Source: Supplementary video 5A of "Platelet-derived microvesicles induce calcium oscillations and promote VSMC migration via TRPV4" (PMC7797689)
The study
The authors collect microvesicles released by collagen I-activated rat platelets (PMVs), add them to cultured vascular smooth muscle cells from rat thoracic aorta, and test whether they affect cytoplasmic calcium and cell migration, and whether the membrane calcium channel TRPV4 is involved.

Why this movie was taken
It belongs to the TRPV4 knockdown experiment. By its caption and the supplement list, this is the control: a cell given non-silencing siRNA (si-NC), filmed before and after PMVs are added; the companion movie shows TRPV4 siRNA. The frames carry no label, and the frame of PMV addition is not given. The cell expresses a FRET calcium biosensor (ECFP and YPet). The single panel is a heat map of the FRET/ECFP ratio: hot colours mean high and cold colours low cytoplasmic calcium; black is background. There are 100 frames; the methods give 30 s between images, but no clock is printed. No scale bar is visible.

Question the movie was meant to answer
How does cytoplasmic calcium behave over time, and where in the cell, in a control-siRNA cell exposed to PMVs?

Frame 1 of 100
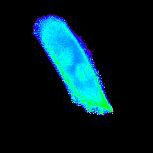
This is a single vascular smooth muscle cell from rat aorta, whose cytoplasmic calcium is read by a FRET biosensor: calcium binding changes the sensor's shape and raises the FRET/ECFP ratio. Smooth muscle cells generally keep resting calcium near 100 nM, with pumps in the plasma membrane and sarcoplasmic reticulum opposing leak, channel entry and store release. A rise activates calmodulin and myosin light-chain kinase, so calcium links outside signals to contraction and to the adhesion and traction changes of migration. TRPV4 is one entry route, and the non-silencing siRNA should leave it intact. The experiment asks whether platelet microvesicles shift this balance, to be compared with the TRPV4-knockdown cell.

The cell now appears to be at rest, since the ratio is low to moderate throughout and no part approaches the top of the scale; one quiet image cannot say whether the microvesicles have been added. It is elongated and polarised, with one rounded end and one ending in a sharp corner. Calcium reads slightly higher at that corner and along the flanks than in the middle, where the nucleus probably lies. This may reflect entry near the membrane, but the thin margins give noisy ratios, so the outermost rim is unreliable. Which end leads cannot be judged yet.

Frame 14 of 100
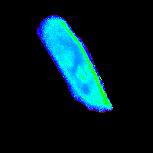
The cell is still holding its cytoplasmic calcium low: over about 6.5 minutes, if images are 30 s apart, the ratio through the cell body stays low to moderate, with no burst, sustained rise or travelling wave in any image. Extrusion and uptake by pumps are probably balancing leak, whether the microvesicles have not been added, have had no effect yet or have stopped acting.

The higher ratio along one flank has switched to the opposite flank, with the first side falling as the other rises while the interior barely changes. A slight shift between the ECFP and FRET images would produce such paired edges, so my earlier suggestion of calcium entry near the membrane is not supported. A small low-ratio patch has appeared in the cytoplasm toward the cornered end, possibly an organelle or a local change in thickness.

The cell is slowly drawing in at both ends, more at the rounded one: its outlined area falls by about a tenth and its length by about 5%. This is gentle retraction or loss of thin margin, not migration, since the body does not advance.

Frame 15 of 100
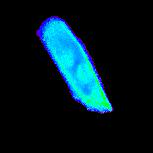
The cell remains at resting calcium. In this single interval, about 30 s, the ratio through the cell body hardly changes, so pumps and leak still appear balanced and there is no sign yet of a response to microvesicles.

The high-ratio band along one flank has largely faded, all along its length at once and without spreading inward. Calcium entering there should have diffused into the neighbouring cytoplasm, so this strengthens the case for a small shift between the two sensor images.

With that band weakened, the cornered end still reads slightly above the rest on both sides. This may be a shallow real gradient, but the difference is small. The low-ratio patch near that end and the low strip through the mid-cell both persist, so they are probably cell structure, such as the nucleus or organelles. Thickness alone, which I suggested earlier, is a weak explanation because a ratio largely cancels it. Neither end has clearly advanced or retracted.

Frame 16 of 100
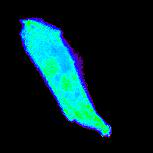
The cell here has a different shape and place, and the change is too large for a single 30 s interval. It is about 30% longer and covers about 35% more area, and the image as a whole differs several times more than any earlier neighbouring pair. The rounded end is now an angular, broader front, and the cornered end is drawn out into a narrow process. The paired mid-cell patches and nearby low-ratio areas keep their arrangement, so this is very likely the same cell. Smooth muscle cells usually remodel adhesions and actin over many minutes, so unseen time separates the two images, and the clip may join two parts of a recording. This pair alone does not show which part came first, so the displacement cannot be read as migration.

Calcium reads modestly higher through much of the body, most clearly in the mid-cell patches and toward the drawn-out end, so it is not just an edge effect. It is a difference between two states of the cell and not a rise seen happening. Channel entry or store release may be greater in this state, but focus or sensor bleaching across the gap could also contribute, and nothing here shows a response to microvesicles or implicates TRPV4.

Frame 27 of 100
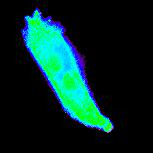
The cell shows a brief calcium rise rather than a sustained climb. At frame 21 the ratio jumped within one interval, most strongly at the broad end, where it fell off from the rim inward, and more weakly in the mid-cell patches. At frame 22 the broad end was still high and the rise had spread more weakly through the mid-cell patches and the narrow end; by frame 23 the cell was back near its earlier level. A uniform brightness shift would not start at one end, so local channel entry or store release, spreading along the cell over about 30 s before pumps clear it, is plausible. In the current frame both ends are modestly raised again; neither rise identifies TRPV4 as the source.

Both ends keep extending and withdrawing short spikes and ragged lobes while the flanks hold still, suggesting local actin turnover without net migration. This reshaping stays at the tips, so it does not account for the much larger change before frame 16.

The two oval patches stay put and may be nuclei, perhaps of a binucleate cell, rather than the low strip I suggested; sensor there can read differently from cytoplasm.

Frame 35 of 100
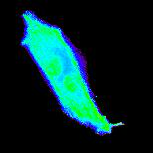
The cell has produced a second brief calcium rise at its broad end and again returned close to its earlier level. At frame 34 the ratio climbed across that end and more weakly in the mid-cell patches, while the narrow end changed little; by the current frame most of it had gone. Recurrence in the same region makes a local burst of channel entry or store release, followed by pumping, more convincing than it was from frames 21 and 22 alone, although focus or thickness changes there could contribute. This one stays local, whereas the first reached the narrow end. There is still no sustained climb, and the source remains unidentified. The raised strip along one flank has again switched sides, so it probably reflects image misalignment.

The broad end withdrew its spikes by frame 30, well before this rise, and now has smoother, inward-curved edges between corners, as expected if tension pulls membrane between adhesions. The narrow end sends out a changing thread beyond its former tip, probably a filopodium rather than a retraction fibre. The cell body has not clearly migrated.

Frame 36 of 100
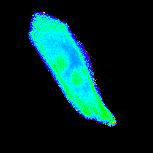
The cell's calcium has not risen across this break; it reads slightly lower through the broad end and mid-cell, while the narrow end stays modestly raised. Pumps are therefore still keeping up with entry and release, although a change in focus could account for a drop this small.

The two presumed nuclei, both flanks and the low-ratio area beside the nuclei have shifted together with their spacing unchanged. A crawling cell would not carry its whole body so far in 30 s, so the dish or stage probably moved, perhaps when microvesicles were added. The run since frame 16 is exactly 20 images, or 10 minutes, which would suit a planned baseline. If so, the bursts at frames 21-22 and 34 came before treatment and were spontaneous.

Allowing for the shift, the broad end has lost its protruding corner and the narrow end its thread. Retraction over an unseen gap is possible, but thin processes may simply have dropped out of focus. The hot speck at the narrow tip sits on a noisy margin and is not convincing calcium entry.

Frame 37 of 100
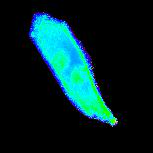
The cell keeps its cytoplasmic calcium near resting level in this interval, with no burst at the broad end and no spreading rise. The interior barely changes, and the broad end reads slightly lower, if anything. If microvesicles were added at the break before frame 36, they have not triggered an immediate response, so pumps are probably still matching entry and release. A slower response remains possible.

The ratio has strengthened along one flank while weakening along the other, again pointing to a shift between the ECFP and FRET images rather than channel opening along one side. The narrow end stays modestly raised, but its side nearest the brighter flank is affected by the same shift.

The presumed nuclei have hardly moved, so the earlier whole-cell displacement was a single jump, as expected from a dish or stage movement and not from crawling. The broad end's margin now dips slightly inward between two corners, perhaps a small local retraction, without net migration.

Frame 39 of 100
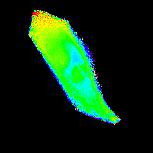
The cell now mounts a stronger calcium rise than the earlier bursts, and it is still building. In the first interval the ratio rises through most of the cell, most at the broad end. In the next, the broad end climbs further toward the top of the scale and the rise extends inward past the nearer presumed nucleus, which almost blends into the surrounding cytoplasm; the narrow half changes little more. A gradient lasting over about 30 s suggests continuing channel entry or store release at that end, with pumps limiting its spread.

If microvesicles arrived at the break before frame 36, this could be their delayed response, but the broad end also fired earlier, so a larger spontaneous burst is possible. TRPV4 remains only a candidate source. The smooth interior rise argues against image misalignment, although the speckled broad end makes its peak uncertain, and focus may contribute.

The presumed nuclei and broad end shift slightly together, so no clear protrusion accompanies the rise.

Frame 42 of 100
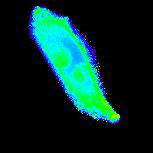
The cell is now firing separate calcium spikes instead of building one sustained rise, which corrects my reading at frame 39: that rise collapsed by the next image. At frame 41 the strongest spike so far saturated the scale across the broad end, graded down through the nearer presumed nucleus and moderately raised the narrow half, then was gone one interval later. Such reversals suggest brief channel opening or store release, concentrated at the broad end and cut off by closure and fast pumping. At about 30 s per image, each spike's onset and true peak are missed.

The spikes are larger and closer together than at frames 21-22 and 34, as a microvesicle response after the frame 36 break might be, but spontaneous oscillation remains possible. The gradient argues against a uniform exposure change, though focus could contribute.

The broad end's two corners push slightly outward with the spike and stay there afterward while the nuclei hold still, suggesting local protrusion, not migration.

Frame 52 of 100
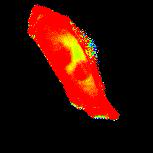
The cell's calcium signalling has escalated, and the broad end is no longer the only part that fires. At frame 44 a burst saturated the broad end and raised the narrow half moderately. At frame 46 the pattern reversed: the narrow end saturated and the rise graded back past both presumed nuclei, with a smaller peak at the broad rim. One image later only the broad end was hot, and at frame 48 nearly the whole cell was high, both presumed nuclei included. The ratio was near baseline at frame 45 and again at frames 49 to 51, apart from a modest rise at the narrow end at frame 50, so pumps were still clearing each load. By frame 52 both ends and both presumed nuclei saturate. Either end can therefore start or dominate a burst. Regenerative store release, in which calcium opens further release channels, could carry local entry across the cell, but widespread channel entry would also fit. Saturation at frame 52 hides the starting point.

The cytoplasm beside the nuclei rises too but stays lower, perhaps because organelles there hold less responsive sensor.

Small lobes formed along the narrow end's flank and one broad-end corner before the last rise, without net migration. The escalation after frame 36 favours a delayed microvesicle response, but spontaneous firing and the TRPV4 question remain unresolved.

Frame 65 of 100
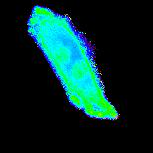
The cell cleared the whole-cell calcium rise within one interval, about 30 s, then returned to local firing. By frame 53 the ratio was near baseline throughout, which points to release or entry stopping quickly and pumps removing the load. Bursts at frames 56, 61 and 64 again peaked at the broad end and graded down past the nearer presumed nucleus. The first two raised the narrow half little beyond its tip; the one at frame 64 reached farther, past the second presumed nucleus. It too is gone in the calm current frame, so there is no plateau, and no whole-cell rise has followed frame 52.

The broad end therefore remains the dominant firing site. Partly emptied stores or recovering release channels could keep these bursts from taking over the whole cell, but events shorter than an interval may be missed. The cytoplasm beside the nuclei stays low during these bursts, consistent with crowded organelles that exclude or buffer the signal.

The small lobes at both ends persist and the nuclei hold still, so this signalling has not produced migration. Repeated firing after frame 36 still fits a microvesicle effect, without identifying TRPV4.

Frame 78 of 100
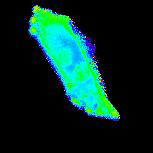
The cell has quietened: no image since frame 65 shows a burst on the scale of those at frames 41 to 64, and the ratio around both presumed nuclei stays near baseline. Pumps are keeping up, and the triggering entry or release has become weaker or rarer, perhaps because stores are partly depleted or channels desensitised. Only spikes shorter than the 30 s interval could have been missed.

Weak rises remain confined to the margins. The broad end brightens at frames 71, 72 and 75 and again now, in a band behind its margin, subsiding in between. The raised flank changes sides between frames 70 and 73, and the narrow end is lower when the broad end is highest. Image misalignment probably explains much of this, although a weak local rise at the broad end cannot be excluded. The broad end's small lobes carry distinct spots of higher ratio. These could be local calcium entry near adhesions, but thin lobes give unreliable ratios.

The lobes have become better defined and the narrow end tapers more sharply, while the nuclei stay put: edge remodelling without net migration. If this quiet lasts, any microvesicle response is transient.

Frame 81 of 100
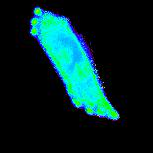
The cell remains quiet: none of the four consecutive images shows a burst, and the ratio around both presumed nuclei stays near baseline, so pumps are still matching entry and release. The raised band at the broad end stays up at frame 79 together with one flank, then both fade by frame 80 as the opposite flank rises. That pairing points largely to image misalignment.

The small lobes keep their higher-ratio centres through this switch, so misalignment alone does not explain them. They may hold slightly raised calcium, from local entry or slow exchange with the cell body, or simply organelle-free cytoplasm where the sensor reads differently. The lobes at the broad end have become rounder and stand more apart as its corners withdraw slightly, perhaps adhesion-held tips left by local retraction, or blebs. The nuclei barely move, so the cell is still not migrating.

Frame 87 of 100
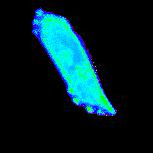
The cell stays quiet, with no burst in any image over these roughly three minutes. The ratio around both presumed nuclei stays near baseline, so pumps still hold calcium down and the earlier firing increasingly looks transient, whether or not microvesicles caused it.

The edges are changing instead. At the broad end the lobes lose their higher-ratio centres one after another, the one farthest along the flank first, and become ragged, separated from the body by a widening low-ratio zone. At the narrow end the margin between lobes thins, the rounded tip shrinks, and another lobe stands out along the flank. Both ends draw in slightly while the nuclei hold nearly still, suggesting retraction around points that remain attached. Blebs, which I suggested at frame 81, usually resorb within a minute or two, so these long-lived lobes are more likely adhesion-held remnants.

The fading could be falling local calcium, but thinning lobes also carry too little sensor for a reliable ratio.

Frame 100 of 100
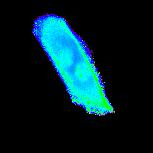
The cell stays quiet to the last frame of the clip: no burst appears, and the ratio around both presumed nuclei drifts slightly lower, so pumps still match entry and release. The narrow end's margin is raised at frames 89 and 91; at frame 93 it falls as the broad end rises. Such swapping between ends points mainly to image misalignment.

The broad end keeps drawing in, and the narrow end withdraws a little. Its corner lobe is gone by about frame 92, and the lobe nearest the flank merges into a smooth, rounded, low-ratio rim by the last frame. That last lobe regained a high centre from frame 90 to 93, so the fading I described at frame 87 was not a steady local calcium fall. Gradual loss of the lobes fits release of adhesion-held remnants, without net migration.

Overall, firing was strongest between frames 38 and 64, then subsided. A transient microvesicle response fits, but bursts at frames 21-22 and 34 and the unmarked addition time leave spontaneous activity possible. TRPV4's role depends on the knockdown comparison.

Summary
Cytoplasmic calcium in this smooth muscle cell reflects channel entry and store release opposed by pumps. At 30 s per image, modest bursts at the broad end appear at frames 21-22 and 34 (10 and 16.5 min into the clip). After the whole-cell jump at frame 36 (17.5 min), larger ones follow at frames 38-39, 41 and 44 (18.5-21.5 min). At frames 46-48 (22.5-23.5 min) firing shifts from the narrow end to the broad end and then nearly the whole cell, and the whole cell saturates at frame 52 (25.5 min). Local bursts return at frames 56, 61 and 64 (27.5-31.5 min). Each clears within one to three images. The cell is then quiet, its ends draw in, and it does not migrate.

Frames 1-15 were very probably recorded after frame 100 and placed first. Frame 1 matches frame 100 as closely as neighbouring images match each other, frames 15 and 16 differ several times more, and the slow retraction and falling resting ratio continue from frame 100 into frames 1-15. Image files numbered 15 to 114 and sorted by name would give exactly this split. Movies 2A and 2B of the same paper also contain displaced or repeated blocks. The calm at the start is then the late quiet state, and the true start is frame 16.

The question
Partly. Calcium shows brief, repeated spikes and no plateau, most often strongest at the broad end, but once at the narrow end (frame 46) and twice through nearly the whole cell (frames 48 and 52). If microvesicles were added at the frame 36 jump, the probable order gives 20 baseline images (10 min) with two modest bursts. Stronger, more frequent bursts begin about 1 min after the first post-jump image and continue for about 13 min, followed by quiet to frame 100 and through frames 1-15, about 25 min in all. That fits a transient response on top of spontaneous activity. The addition time and frame order are inferred, this is one cell, and image spacing hides peaks. Another microvesicle-treated control, in DMSO (movie 4C), instead rose through the whole cell and stayed above its starting level, so cells differ. The TRPV4-knockdown movie (5B) shows no burst, but it holds only 20 distinct images with addition unmarked, so it cannot settle TRPV4's role.

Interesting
1. The broad end fires repeatedly while the narrow half often rises little (frames 34, 39, 47, 56, 61), yet the narrow end can dominate (frame 46). Channels or release sites may be concentrated at the ends, more at the broad one. In airway smooth muscle, TRPV4 is reported to associate with a store-release channel, IP3R1, and the Na+/Ca2+ exchanger (PMC6910018), so local entry, release and removal could be coupled; whether that holds here is a guess. Faster imaging, with external calcium removed or stores emptied, would separate entry from release.

2. The ends begin to retract and the lobes to disappear about 8 min after the last burst (from about frame 80), and the cell shortens by about a fifth by frame 15 in the probable order. Calcium-activated contraction or adhesion turnover could act with a delay, but one sequence cannot show cause. Imaging an adhesion marker with calcium, with and without myosin or calpain inhibition, would test this.

3. The resting ratio in the cell body dips slightly at the frame 36 jump, nearly holds between bursts, and falls further only from about frame 80, together with the retraction and not with the end of firing. Pumps may have become more active, or leak may have fallen. Confidence is low, since unequal bleaching of ECFP and YPet, rounding or a focus change could mimic it. End-of-run calibration, an untreated time control and a calcium-insensitive sensor would test this.

